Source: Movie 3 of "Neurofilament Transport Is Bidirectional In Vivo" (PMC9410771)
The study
The authors dissect nerves from hThy1-paGFP-NFM transgenic mice, whose neurons express low levels of a photoactivatable GFP-tagged neurofilament protein. They activate a short stretch of each myelinated axon with violet light and follow the fluorescence over time, comparing ages, sexes, nerve positions and a metabolic inhibitor treatment.

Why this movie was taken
The caption assigned to this file describes tibial nerve from an 8-week-old male, perfused with saline containing glycolysis inhibitors (2-deoxy-D-glucose and iodoacetate) to test dependence on metabolic energy. It is unsure that file and caption match; this could be another movie of the set, so treatment, age, sex and nerve are not certain. Grey signal is activated paGFP-NFM, by spinning disk confocal. Single panel; proximal left, distal right; activated segments 40 µm long. Clock is minutes:seconds, 00:00 being 1 min after activation; frames 30 s apart, to 30:00. Photobleaching occurs during filming.

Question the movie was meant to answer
How does the fluorescence within the activated segments, at their two ends and in the flanking axon compare over 30 min?

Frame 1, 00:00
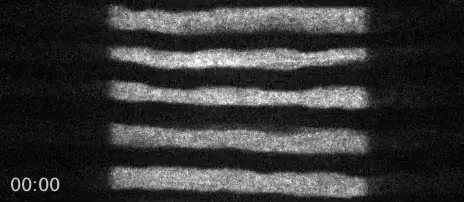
These are five parallel myelinated axons, each a cylinder of axoplasm packed with neurofilaments, long polymers (NFM is one subunit) that run along the axon and help set its calibre. Other work shows that neurofilaments also move: kinesin carries them distally and dynein proximally along microtubules, in brief fast runs separated by long pauses, so the population drifts slowly, with a net distal bias. Both motors burn ATP, and in adult mouse tibial nerve glycolytic inhibitors kept marked segments sharp and blocked their loss of filaments (PMC10035772). Whether the ends blur is therefore a test of the uncertain inhibitor label here.

Activation marks the paGFP-NFM already present in one 40 µm stretch. Filaments that leave should dim the ends more than the middle, soften the ends and brighten the flanks, more so distally if the bias holds; bleaching alone would dim the segment without filling the flanks.

One minute after activation, the marked filaments still lie almost wholly where they were activated. Photoactivated paGFP-NFM fills each axon's width, about 2.5–3.5 µm, fairly evenly, as expected of filaments distributed throughout the axoplasm. The dark gaps probably contain myelin and other unlabelled tissue. The ends are aligned across axons and mostly steep, although the proximal ends of the first and second axons are already softer. The flanks are nearly dark; their faint haze probably includes autofluorescence and unconverted paGFP, which these axons show before activation in other work (PMC10035772), perhaps with a few early departures.

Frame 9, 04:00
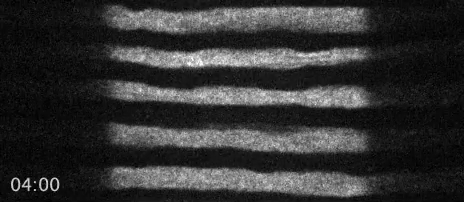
A small fraction of the neurofilaments has begun to leave, while most stay put. The segment ends have broadened by about a third: the fall from full to flank brightness now takes about 3 µm on average, against a little over 2 µm at the start. Faint marked NFM extends past both ends of the second, third and fifth axons, with a streak beyond the third axon's distal end from about 01:30. Movement in both directions fits kinesin- and dynein-driven runs; other work found little contribution from diffusion in this nerve (PMC10035772). The distal flank has gained more than the proximal one in the second and fifth axons, an early hint of distal bias.

The segments' middles dim by about a tenth without shifting as a block, as expected if most filaments are paused; bleaching probably accounts for most of that loss. Axons with blocked glycolysis keep sharp ends in other work (PMC10035772), so this early blurring suggests that the motors here still have ATP.

Near the second axon's distal end, a thin dark slit sharpens between bright strands, possibly an organelle excluding filaments or a focus change.

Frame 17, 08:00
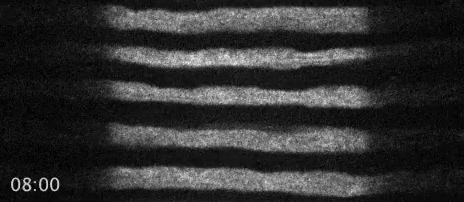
Marked neurofilaments keep trickling out of the segments while most remain in place. By 08:00, photoactivated NFM forms faint tails beyond both ends of the second and third axons, and the fifth axon's distal flank has brightened most of all. The flanks gain signal despite bleaching, which supports real export. Signal grows in both directions, fitting mixed kinesin and dynein runs, but four of the five axons have gained more on the distal side, and about two thirds of the total gain lies there.

The first axon's far distal flank stays weak, yet its distal end has softened about as much as those of the fourth and fifth, so it probably exchanges filaments too, perhaps over shorter distances. In most axons the last few micrometres inside the ends now dim more than the middle. Uniform bleaching would not do this, whereas departure would, because filaments leaving an end are replaced by unmarked ones. The middle has lost roughly 15%, probably mostly by bleaching. Ends blur while the axons' side margins stay sharp, so defocus is not the main cause, and an effective glycolytic block looks unlikely.

In the second axon, the single dark slit gives way to several fine lengthwise striations by 07:30–08:00, perhaps as an elongated organelle or neighbouring filament bundles shift, or as the focus drifts.

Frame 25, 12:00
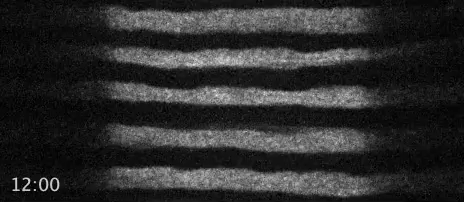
Marked neurofilaments continue to spread slowly out of the segments. The ends keep broadening, and the full fall in brightness now takes about 4 µm on average. The first axon's distal end shares in this: it has softened gradually from the start and grades into a faint haze by 12:00. The second axon's distal tail persists and follows the axon's own curve, so this photoactivated NFM lies along the axon rather than in background. Faint signal also remains beyond the proximal ends of the second and third axons. Distal flanks have gained more than proximal ones in four of five axons, about 60–65% of the total, with the first axon the exception. That fits a modest net distal bias over strongly bidirectional movement, close to the 60% anterograde and 40% retrograde split cited for mouse tibial nerve (PMC10035772).

The segments dim slightly further without shifting, and bleaching contributes to that loss. Continued blurring weighs further against an effective metabolic block.

The second axon's striations sharpen around 09:30–10:00, then fade, while a notch in the fifth axon's margin deepens and shallows over similar times. Such shared timing favours a small focus shift over organelles or filament bundles rearranging.

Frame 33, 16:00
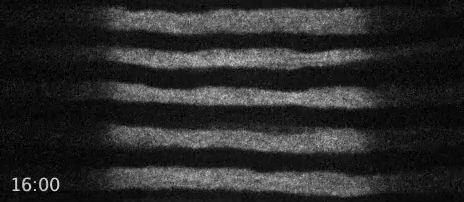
Marked neurofilaments go on leaving at a slow trickle. The second axon's distal tail now follows the axon's curve nearly to the edge of the view, about 14 µm past the segment, and the third and fifth axons also carry marked NFM that far distally. Faint photoactivated NFM persists beyond both ends of the third axon. The fourth axon's distal haze is weaker. It includes one speck, about 7 µm past the segment, that has stayed in place since the start, probably an autofluorescent organelle rather than an arriving filament.

In other work, neurofilament runs reach roughly 0.5 µm/s but last only about 5 s, and filaments pause more than 99% of the time (PMC10035772). The haze therefore probably sums many unseen short runs and pauses. Freely diffusing subunits would be expected to spread this far within minutes, so the slow build-up favours filament transport.

The segments' middles have dimmed by about a quarter and the ends somewhat more; the ends widen without moving. Bleaching lowers the whole segment, while departures account for the extra loss at the ends. The flank gains are now closer to balanced between the two sides, so the bias is modest and varies among axons. The continuing spread does not fit blocked glycolysis.

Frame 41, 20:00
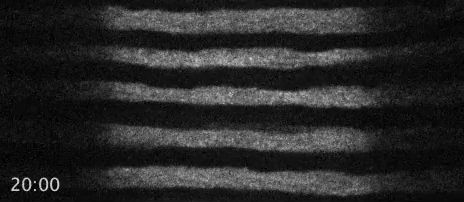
The axons keep the same pattern: a small share of marked neurofilaments has spread past both ends, while the segments stay far brighter. Photoactivated NFM persists in the second axon's curved distal tail, beyond both ends of the third axon and, most strongly, distal to the fifth; the first axon's distal haze is still weak. The tails hold roughly steady in brightness while bleaching has taken about a third of the mid-segment signal. Relative to the middle, they have therefore probably kept growing, as new arrivals offset bleaching and onward movement out of view.

All the axons' segments now fade more gradually toward their ends, over about 5 µm on average and most gradually in the second axon. That fits how exchange should work: a filament leaving the middle is replaced by marked neighbours, whereas one leaving an end is replaced by unmarked filaments from the flank. Uniform bleaching would not produce this. An axon tilting out of focus could, but the side margins near the ends stay sharp.

The narrowed stretches in the second and third axons stay put, so axon shape is stable while filaments exchange through it. The broadening ends make an effective glycolytic block unlikely here.

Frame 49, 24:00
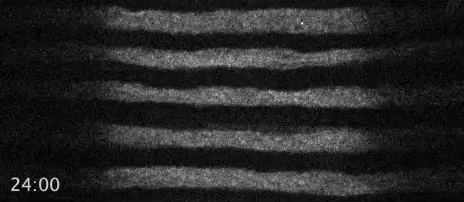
The axons show no new phase: most marked signal still sits where it was activated, and a small share remains spread beyond both ends. Photoactivated NFM persists in the second axon's curved distal tail, on both sides of the third axon's segment and distal to the fifth, without clear brightening. The segments dim slightly further, mostly through bleaching, while the flanks hold their level and so probably gain slightly relative to the segments.

In adult mouse tibial nerve, other work estimates a net neurofilament velocity of only about 0.06 mm/day (PMC10035772), which is about 1 µm over 24 minutes. Net drift should therefore be almost invisible here, whereas bidirectional runs should widen the ends and fill the flanks without sliding the block. The segments do exactly that: their centres stay within about a micrometre of where they began while their ends have more than doubled in width.

The first axon joins in. Its distal end is now about as blurred as it has been, and the stretch just inside that end has dimmed clearly more than the middle. The first axon's brief bright speck appears in one frame, so it is not evidence of a moving filament.

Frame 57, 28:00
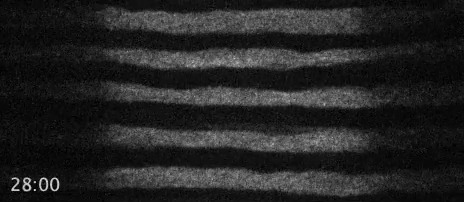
Most of the marked signal remains in the segments 29 minutes after activation, with a small share still spread past both ends. The first axon's distal end looks steeper than at 24:00, but it is still nearly twice as wide as at the start, and the stretch just inside it has lost roughly a quarter of its brightness relative to the middle. Filaments have therefore probably left that end too, although a small focus change may shift its apparent sharpness from frame to frame. Neurofilaments are often many micrometres long, so some probably straddle the boundary with only part of their length marked.

The middle of a 40 µm segment cannot show how many filaments have moved, because marked neighbours replace those that leave. In other work about 40% of marked filaments left a 5 µm window within 30 minutes (PMC10035772), so considerable exchange may be hidden inside these segments.

Photoactivated NFM persists in the second axon's curved distal tail, beyond both ends of the third and distal to the fifth, without clear brightening, and the segments dim slightly more. Lengthwise striations return near the second axon's distal end, probably with a small focus change. Broadening at every end still argues against a block of glycolysis.

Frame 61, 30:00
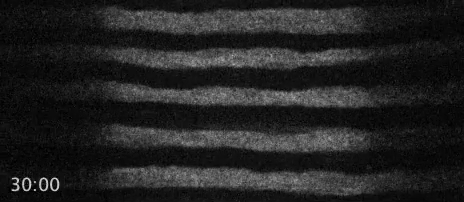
The axons end the movie with most marked signal still in the segments where it was activated 31 minutes earlier. The segments' middles have fallen to a little over half their starting brightness and their ends further, but none has slid as a block, and every end is wider than at the start, the first axon's distal end included. Photoactivated NFM remains faintly beyond both ends of the second and third axons and is strongest distal to the third and fifth.

This pattern fits a neurofilament population that pauses most of the time and exchanges across both ends through brief motor-driven runs. Bleaching lowers segment and flank signal alike, so the steady flanks beside fading segments suggest that marked filaments kept arriving, probably more slowly in the second half. Slightly more than half of the flank gain lies distally, a modest bias carried mainly by the third and fifth axons.

The spread makes the inhibitor treatment unlikely in this movie. In other work, glycolytic inhibitors kept marked segments sharp with negligible loss over 30 minutes (PMC10035772), whereas here the ends have more than doubled in width and the flanks have filled.

The second axon's dark slits change place between frames, so they give no evidence of filaments rearranging.

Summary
Neurofilaments fill the axoplasm and help set axon calibre. In other work, kinesin and dynein move them along microtubules in brief runs separated by long pauses. Photoactivated paGFP-NFM marks the polymers in one stretch of each of five axons. At 00:00 the marked filaments form segments with mostly steep ends and nearly dark flanks. By 04:00 the ends have softened and faint NFM lies beyond both ends of the second, third and fifth axons. By 08:00 these tails are clearer, the fifth axon's distal flank has gained most, and the segment ends dim more than the middles. By 16:00 marked NFM reaches about 14 µm past the distal ends of the second, third and fifth axons. From 20:00 to 30:00 the tails hold steady while all segments keep dimming, so relative to the segments they probably still grow. No segment slides as a block, and axon outlines barely change. This fits a population that is mostly paused but exchanges filaments in both directions, probably by motor-driven runs. Bleaching causes most of the mid-segment dimming.

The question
Within the segments, the middles fall to a little over half their starting brightness by 30:00, yet remain far brighter than the flanks. The last few micrometres inside the ends lose a further 10–30% relative to the middle, which uniform bleaching cannot explain. The ends more than double in width, from a little over 2 µm to about 5 µm, while staying within about a micrometre or so of their original positions; the side margins stay sharp, so defocus is not the main cause. The flanks gain signal on both sides, most strongly distal to the third and fifth axons. About 55–65% of the flank gain is distal, a modest bias that the first axon does not share. The inhibitor label probably does not belong to this movie: inhibited axons kept sharp ends with negligible loss in other work (PMC10035772), and one other movie of this set (file 7) looks like that, with ends that stay sharp and flanks that barely fill for 30 min. Its own caption names a different experiment, so captions and files may be shuffled. The exact departing fraction still needs a bleaching control.

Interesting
1. Flank signal rises fastest early, then levels off. Allowing for bleaching, the gain by 30:00 is still roughly two to three times that at 08:00, so export slows rather than stops. Other work finds two phases of departure, from filaments in short pauses of about 4 min and in long pauses of about 2 h (PMC10035772), which could explain this. Confidence is moderate, since onward movement out of view also flattens the tails. Bleach-corrected decay curves over hours would test it.

2. Neighbouring axons differ: relative to their own segments, the distal flanks of the third and fifth axons gain at least twice as much as those of the first and fourth. Axons may differ in the fraction of filaments moving. Confidence is low, because flanks may lie at different depths in the focal plane. Z-stacks with per-axon measurements against calibre would help.

3. Narrowed stretches in the second and third axons, about 2 µm wide against 2.7 µm nearby, persist while filaments exchange. I am fairly sure the narrowing persists. Local filament number, or faster transit through narrow stretches, might sustain it. Electron microscopy could count filaments there, and activating short windows inside and outside the narrowing could compare departure rates.

